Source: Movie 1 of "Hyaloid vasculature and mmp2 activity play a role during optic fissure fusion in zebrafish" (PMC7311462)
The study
The authors examine how the optic fissure, a temporary opening in the ventral developing retina, closes in zebrafish embryos, comparing normal embryos with pax2a-/- mutants, a model of coloboma (failed fissure closure).

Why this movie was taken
It is the wild-type recording of the pair. A living, anaesthetised Tg[kdrl:mCherry] embryo, embedded in agarose, is filmed in the region of the optic fissure. Red is mCherry in vascular endothelial cells; no other structure is marked. Confocal z-stacks (75 µm thick, 2.5 µm steps, 20x objective) were taken every 10 min for about 6 h, stated as 24-30 hours post fertilisation, and reconstructed in 3D. Single panel; no clock or scale bar is visible in the frames supplied, and orientation is not stated. Many frames are repeats (about 33 distinct of 125).

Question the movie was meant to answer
What do the mCherry-expressing cells in the region of the optic fissure do over this period?

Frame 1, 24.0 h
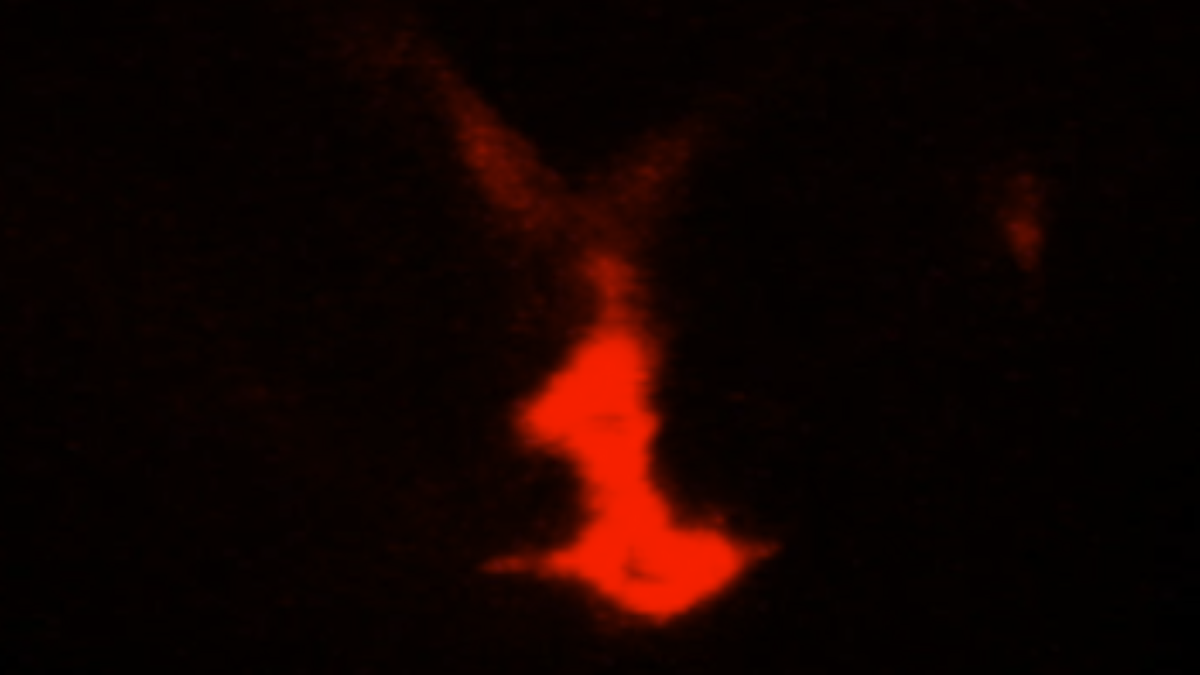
The system is the blood supply growing into the embryonic eye. The optic cup forms with a ventral slit, the optic fissure, through which endothelial cells normally enter to build the hyaloid vessels behind the lens. In zebrafish the fissure margins later meet, lose their basement membrane and fuse, starting at about 35 h (PMC7215994), after this recording. Kdrl is a VEGF receptor, so its promoter marks endothelial cells with mCherry; the retina and fissure margins are unlabelled and must be inferred. The experiment compares these cells in normal and pax2a-/- embryos, whose fissures fail to close. Although listed as the wild type, this recording is second in the paper's file order, the place of the pax2a-/- movie, so the embryo is probably the mutant.

At 24 h, endothelial cells already form a continuous cord, probably lying along the fissure. One end is broad and extends thin, tapering processes to both sides, resembling the filopodia-bearing protrusions of sprouting cells. The cord also bulges to one side midway, and its other end narrows into two dim, diverging arms. These could be early hyaloid branches, or files of cells reaching the fissure from vessels beside the eye. Small dark slits could be gaps between cells or a beginning lumen, but signal saturation hides cell borders, so neither cell number nor perfusion can be judged. A separate faint patch may belong to another vessel.

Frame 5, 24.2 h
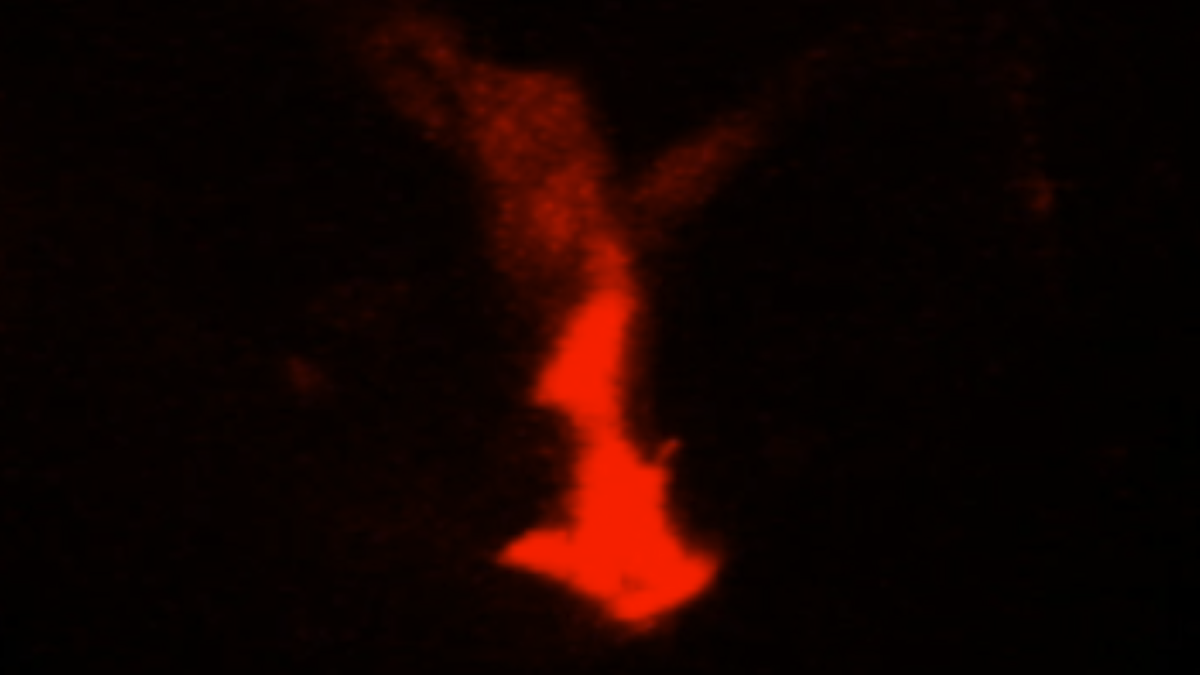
The endothelial cells at the broad end of the cord are actively remodelling their edges within about ten minutes, while the cord itself stays continuous. The long, thin process on one side is now a short, thick wedge, and the opposite tip is blunter. Just above it, a new fine spike projects from the flank where the cord has widened. This turnover fits actin-driven protrusions: one may have retracted or been filled by advancing cytoplasm, while another formed. Sprouting endothelial cells in other vessels probe their surroundings similarly, but one time step cannot separate these possibilities.

The mid-cord bulge is slimmer, so cells there may be elongating along the presumed fissure. A broad, dim sheet now fills the space between the two arms and carries the cord farther from the base, raising the signal there about 2.6-fold. One arm can still be followed beside the sheet, and the other extends farther toward the distant patch. Cells could be advancing along the fissure, but ten minutes is short for so large a gain, and the distant patch also changed. A shift in depth or tilt probably contributes. The slit in the midway bulge is no longer visible and the basal one has shrunk, which weakens the lumen reading.

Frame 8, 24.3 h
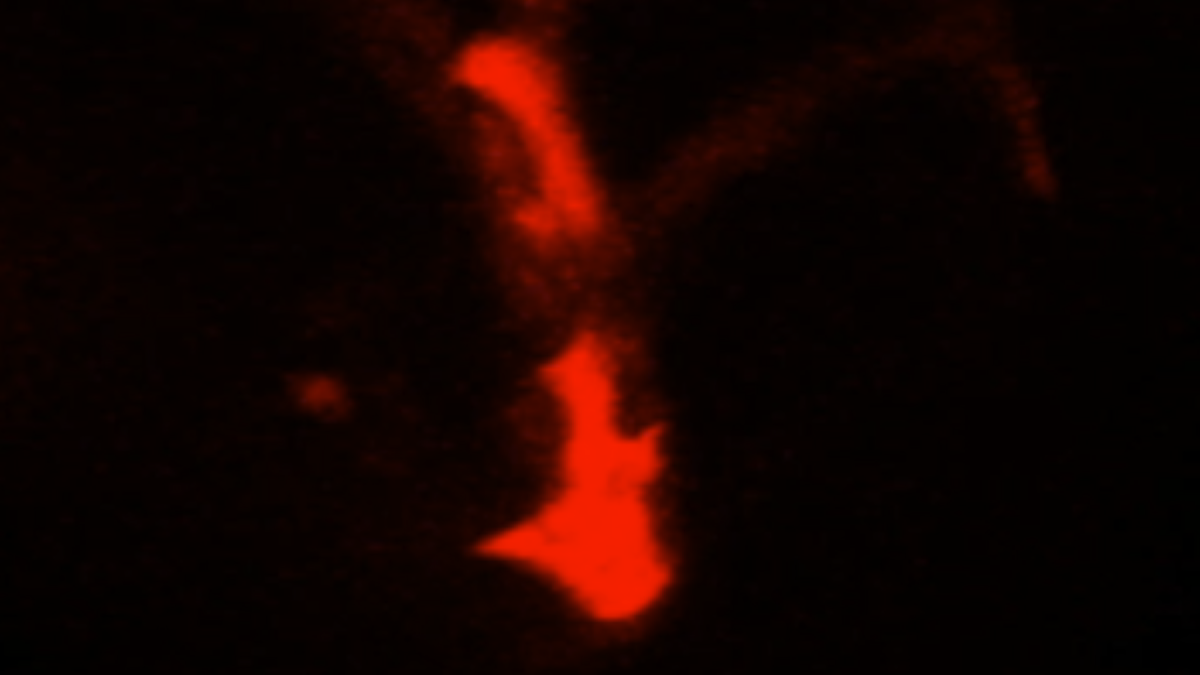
The endothelial cells appear to be rearranging along the cord, with the leading group now lying well beyond the base. The formerly dim sheet contains a bright, curved band of cells, while the stretch between it and the basal cells has narrowed and dimmed. Faint signal still bridges the gap, so a thinned connection is more likely than a clean break. One dim arm still runs beside the band, so the band is a separate group of cells. A cell from the mid-cord bulge may have moved forward, but that would be a long way in ten minutes. mCherry also accumulates too slowly to explain the brightening, so altered depth or tilt probably contributes.

At the base, one lateral process has sharpened to a point while the opposite one has withdrawn into a rounded edge. The fine flank spike now has a broader base, as if cytoplasm had filled a filopodium. The other dim arm now arches into the distant patch, linking the cord to another vessel. In zebrafish, a trail of endothelial cells leaves the primordial midbrain channel, a vein beside the eye, for the fissure at 20–23 h (PMC4406013). That could explain this course better than a hyaloid branch around the lens, although the vessel's identity is a guess.

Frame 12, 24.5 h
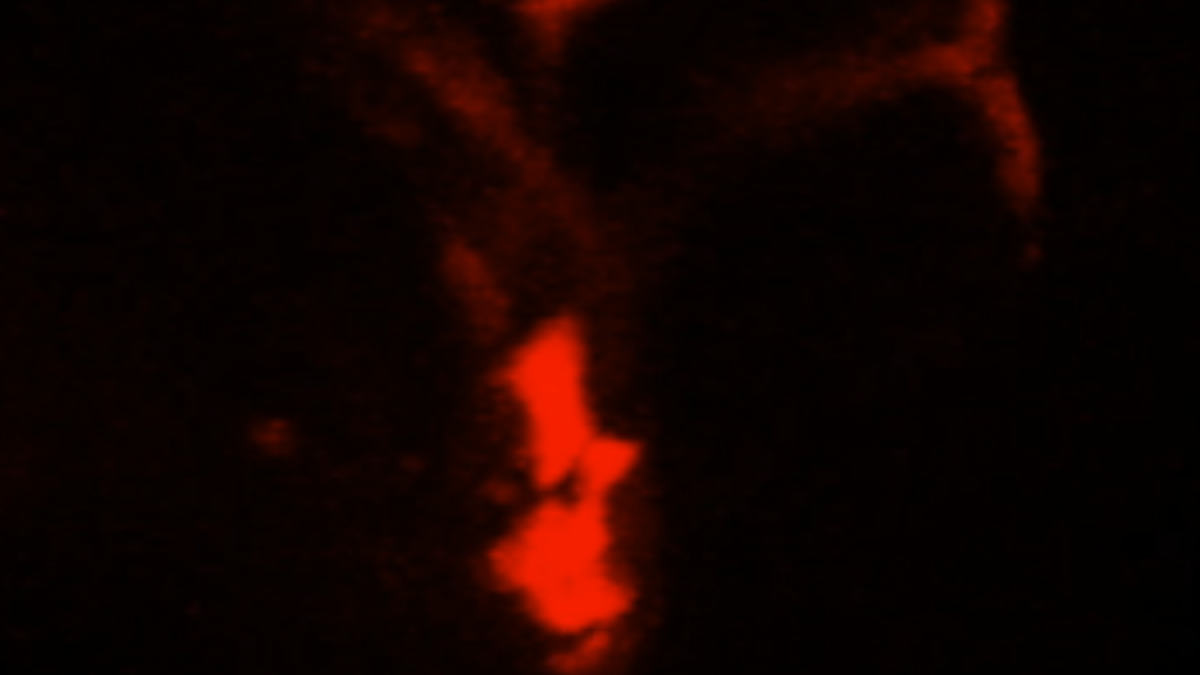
The endothelial cells at the base are loosening into separate units while still adjoining one another. A ragged gap now cuts into the cord from one flank, setting an elongated upper cell, or small group, apart from the broader basal mass. The former flank spike has become a blunt lobe bridging the two. Because the gap opens to the side, cells sliding past each other explain it better than a lumen. The pointed basal process has shortened to a low shoulder, consistent with retraction of an exploratory protrusion. A small bright piece below the base could be another cell arriving or one brought into view.

Farther along, the bright band is gone, leaving dim strands, while bright signal appears at the field's edge. The cells may have advanced, but the faint isolated patch also shifted, so drift probably contributes; the earlier idea of a leading group moving forward remains unproven. The distant vessel now shows a clear branch point, supporting a connected network, though its brightening is probably optical.

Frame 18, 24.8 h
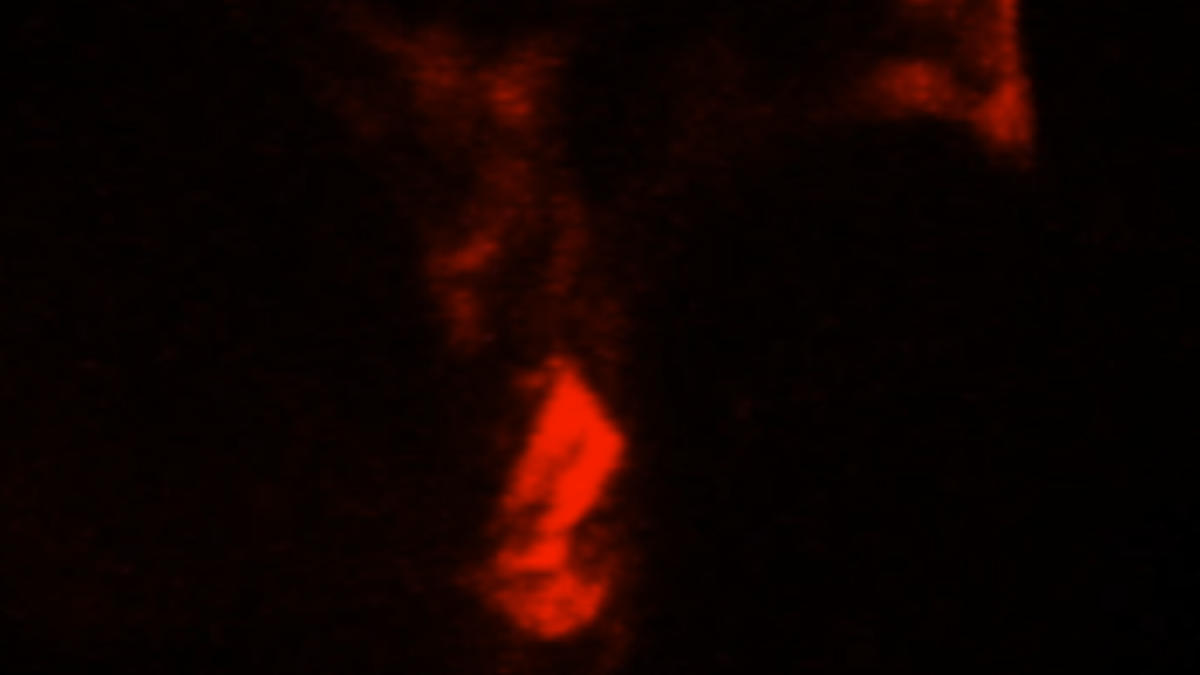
The endothelial cells stay together as one cord and keep reshaping. The side gap closed within about ten minutes as the upper cell group tapered to a point and rejoined the basal mass, so my earlier reading of cells loosening into separate units now looks wrong; a brief opening between shifting neighbours fits better. The blunt flank lobe outlasted the gap, then merged into a broader, angular upper body, probably by retraction or by cytoplasm filling in around it.

A narrow oblique slit now runs within that body. It could be a border between two overlapping cells or an early lumen, but slits here have been short-lived. The basal cells look dimmer and patchy, which could mean they are thinning or some have moved up the cord, though a change in depth could do the same.

Beyond the tip, faint strands flank a darker middle, perhaps two files of cells or vessel walls. The arm between the cord and the distant vessel first brightened into an almost continuous link, then lost about half its signal, leaving a short bright stub on the vessel. Cells may have thinned or parted there after a brief connection. The vessel's trailing branch also shortened while its outline shifted, so a change in depth or tilt is likelier than regression.

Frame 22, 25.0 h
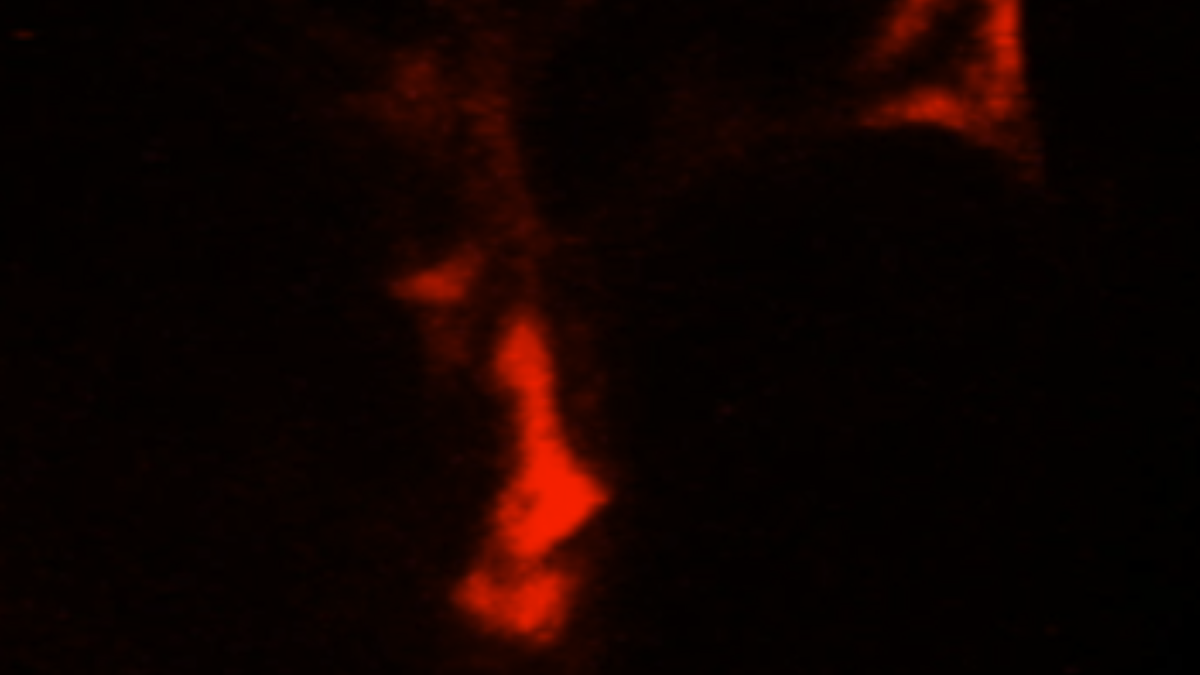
The endothelial cells in the upper cord are elongating away from the base. The compact, angular body has drawn out into a narrow stalk with a slightly swollen tip, lying in line with the faint strand beyond. The tip advanced while the flank corner shifted back toward the base and sharpened, so drift alone cannot explain the stretch, though tilt may contribute. A cell is probably extending along the presumed fissure, with the swelling being its soma or a second cell slipping ahead, and the sharp corner perhaps a protrusion or an anchored edge.

The oblique slit has shrunk to a small dark spot, again giving little support for a lumen. The basal cells remain connected to the upper body only through a dimmer neck, so the cord may be thinning there as cells move apart.

A small wedge beside the tip has brightened and become pointed, possibly a neighbouring cell. The distant vessel's branches are back in view, supporting the earlier view that they had not regressed.

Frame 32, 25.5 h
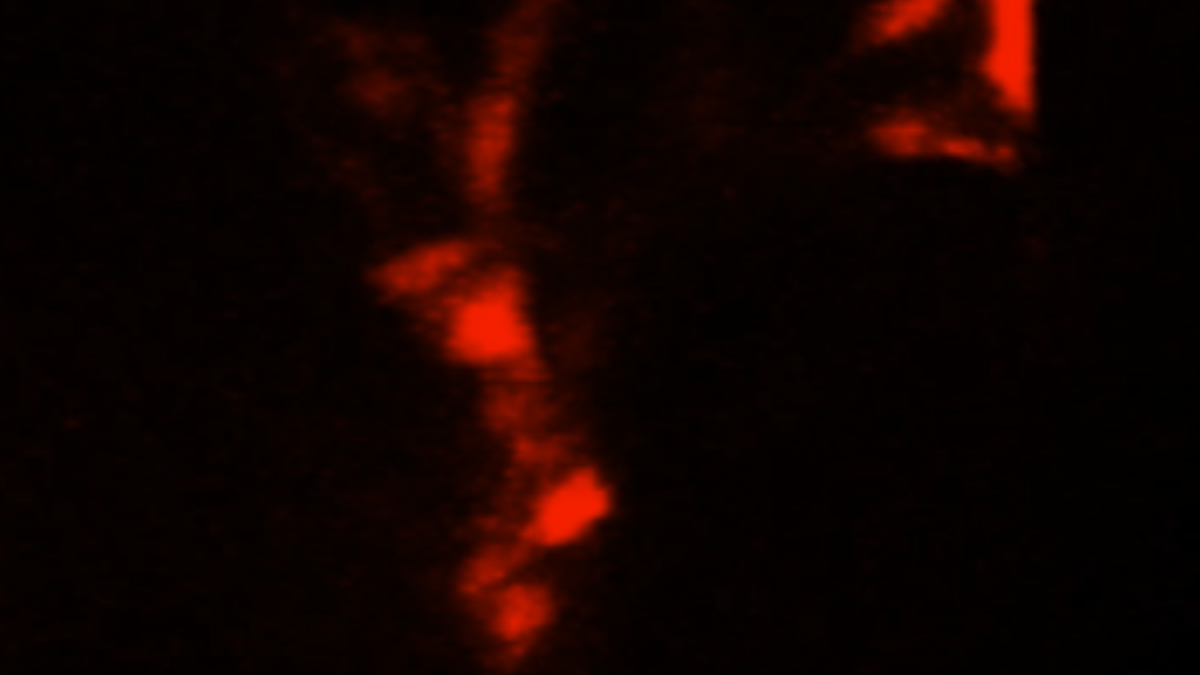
The endothelial cells are spreading out along the presumed fissure, and the cord now resolves into a chain of at least two compact cells joined by thinner, dimmer stretches. The stalk first became continuous with the brightening strand beyond it, then the angular body separated from the stalk's base and rounded into an oval that has stayed in place. The sharp corner I took for a protrusion or anchored edge was therefore probably the side of this separate cell.

A second compact body appeared beside the lateral wedge only within the last ten minutes, as the stalk behind it faded. A cell may have pulled its cytoplasm forward after extending, or the wedge cell may have joined the cord. Rounding concentrates cytoplasmic mCherry and could precede division, but no division is visible.

The basal cells have become smaller and thinner, consistent with some moving up the cord, yet faint signal still links them to the oval cell. No continuous lumen is evident.

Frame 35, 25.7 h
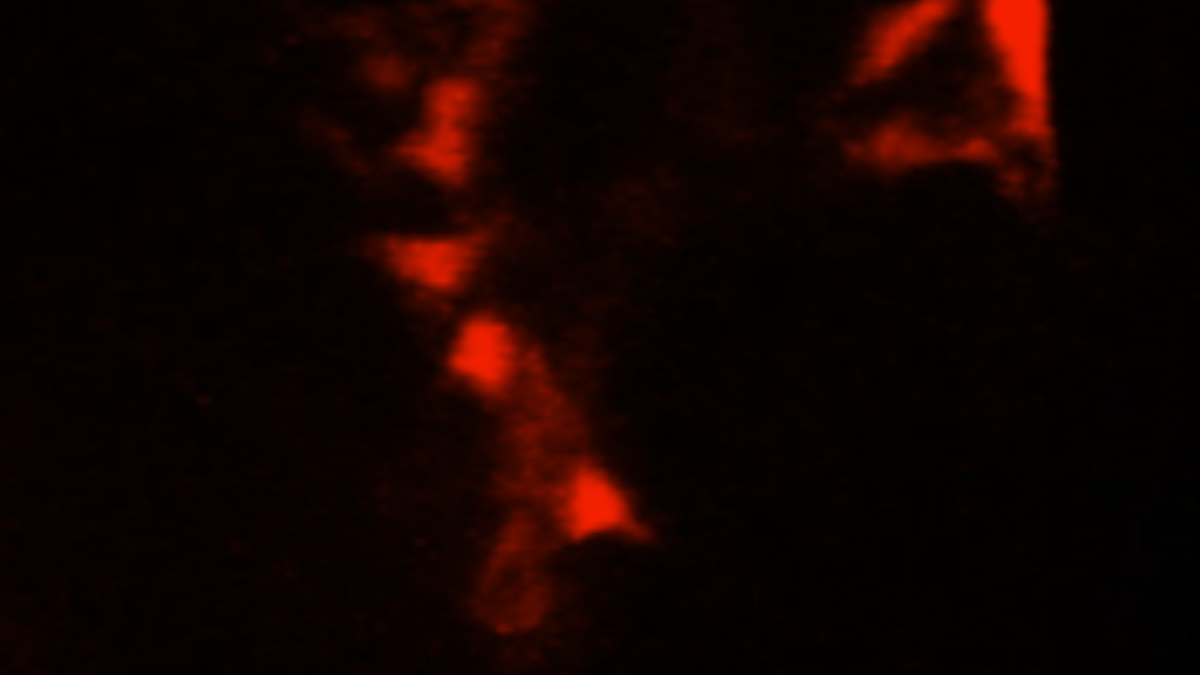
The endothelial cells are resolving further into individual units, now a staggered file of at least four bright bodies along the presumed fissure. The wedge cell and the compact body, joined ten minutes ago, are separated by a narrow dim gap, so they are probably two neighbouring cells, which weakens the idea that the wedge cell had joined the cord. The compact body is smaller and slightly closer to the base, so cells here are not simply advancing. The dim stretch reaches alongside it, suggesting that thinner cells still connect the file.

The oval basal-side cell has become triangular and extends a pointed process away from the cord. This fits renewed probing and argues against its rounding having been a prelude to division. Below it, the basal cells have faded to a faint, ring-like outline, perhaps thinned cells around a space, though a depth change could produce this and a lumen remains unproven.

The strand beyond has condensed into a brighter body with a side point, probably a cell drawing in its cytoplasm, although its sideways shift may include some tilt.

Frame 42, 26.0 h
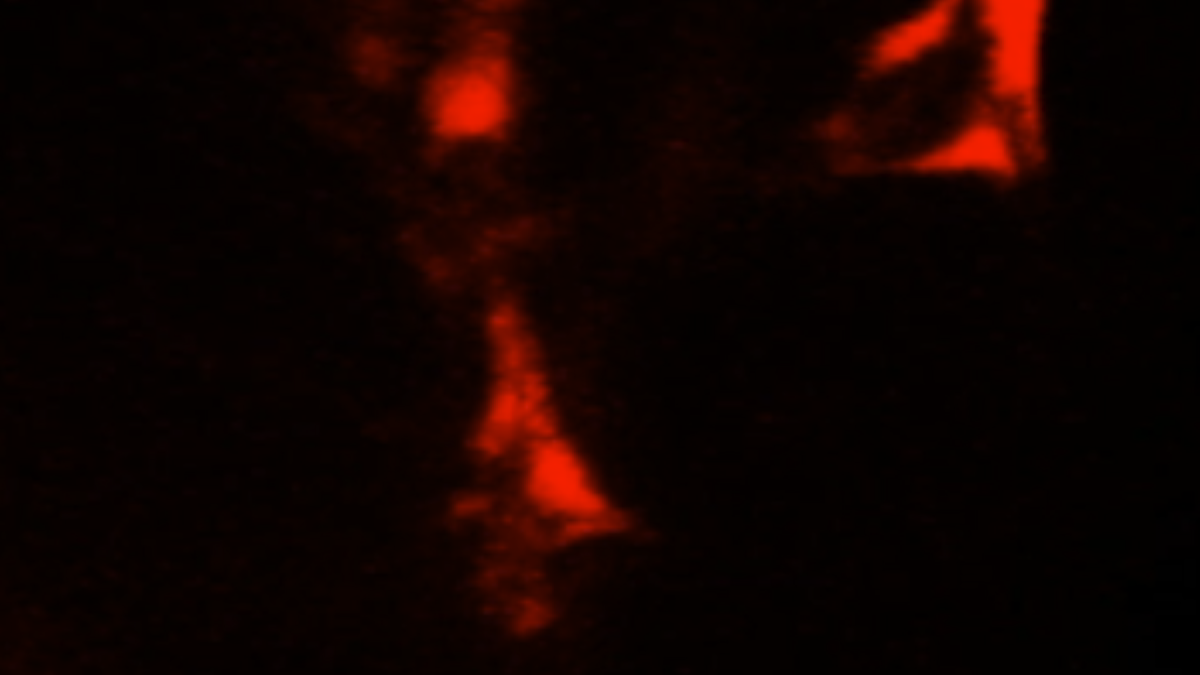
The endothelial cells near the base are drawing back together, which partly reverses the separation into individual units I described. The dim link between the compact cell and the triangular cell first brightened into a firm strand. The compact cell then lengthened alongside it, so two strands now meet at a point facing away from the base. Most of its signal has shifted toward the base while its tip held position, which suggests neighbours sliding and overlapping rather than one-way migration. The triangular cell keeps its pointed outward process, so that protrusion is fairly persistent.

Farther along, the wedge cell faded progressively to wisps. It may have flattened, or moved in depth; nothing shows that it died. The body beyond enlarged, then rounded up farther from the base, leaving only faint signal across the stretch between, so continuity there is uncertain. The basal ring has broken into dim patches, further weakening the lumen reading. The distant vessel also redistributed its signal, so tilt may contribute.

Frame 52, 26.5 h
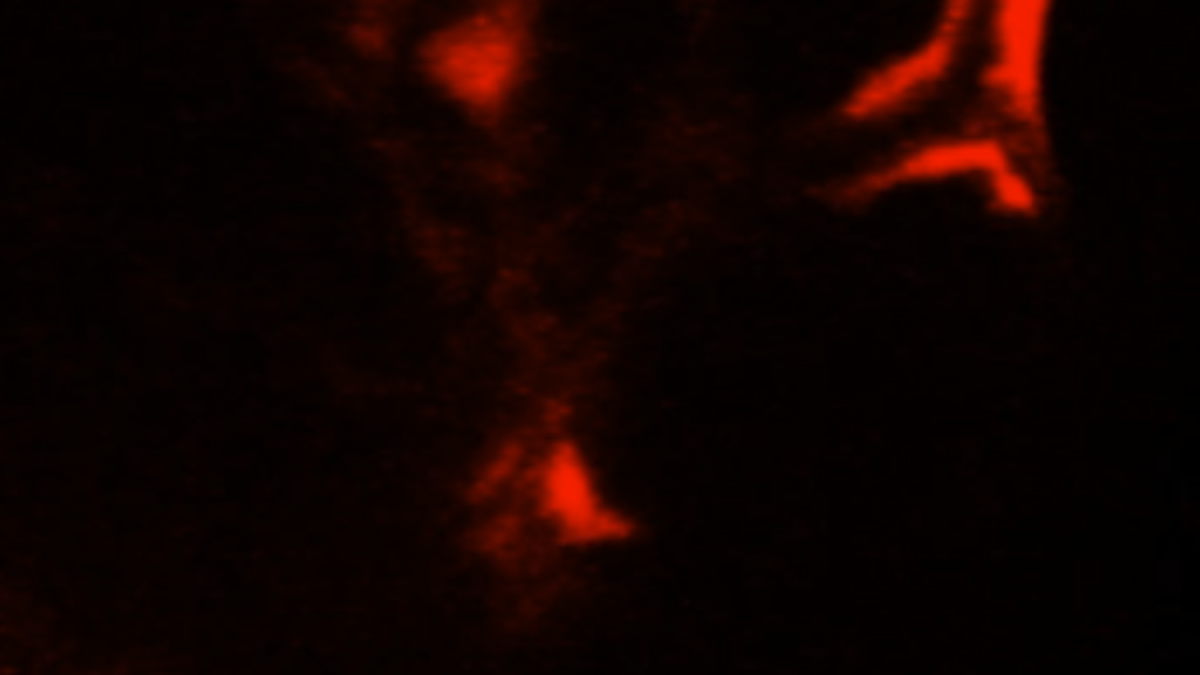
The endothelial cord is thinning out between the base and the far body, so the drawing-together I described at 26.0 h was short-lived. The joined strands dimmed first, leaving their tip as a small isolated spot while the cytoplasm behind it lay closer to the base. Both then faded to a faint haze. The two diverging arms in this haze resemble the dim arms seen at 24 h, so they are probably older thin strands that show once the bright cells have gone, rather than one cell dividing its cytoplasm. The cell may have withdrawn toward the base and flattened, or left the well-imaged depth. The far body moved farther from the base while the distant vessel shifted slightly the other way, so drift alone does not explain the widening gap. It gained no brightness, so nothing shows the cell joining it, and no fragments suggest death. Bleaching alone is unlikely, because the triangular cell and the distant vessel stay bright.

The triangular cell has narrowed but keeps its outward foot, perhaps an anchorage, while the basal cells beside it have faded to streaks. The far body now tapers toward the base, possibly still tethered by thin processes. The distant vessel's branches have sharpened into two strands around a dark space, which may be a lumen or simply a gap.

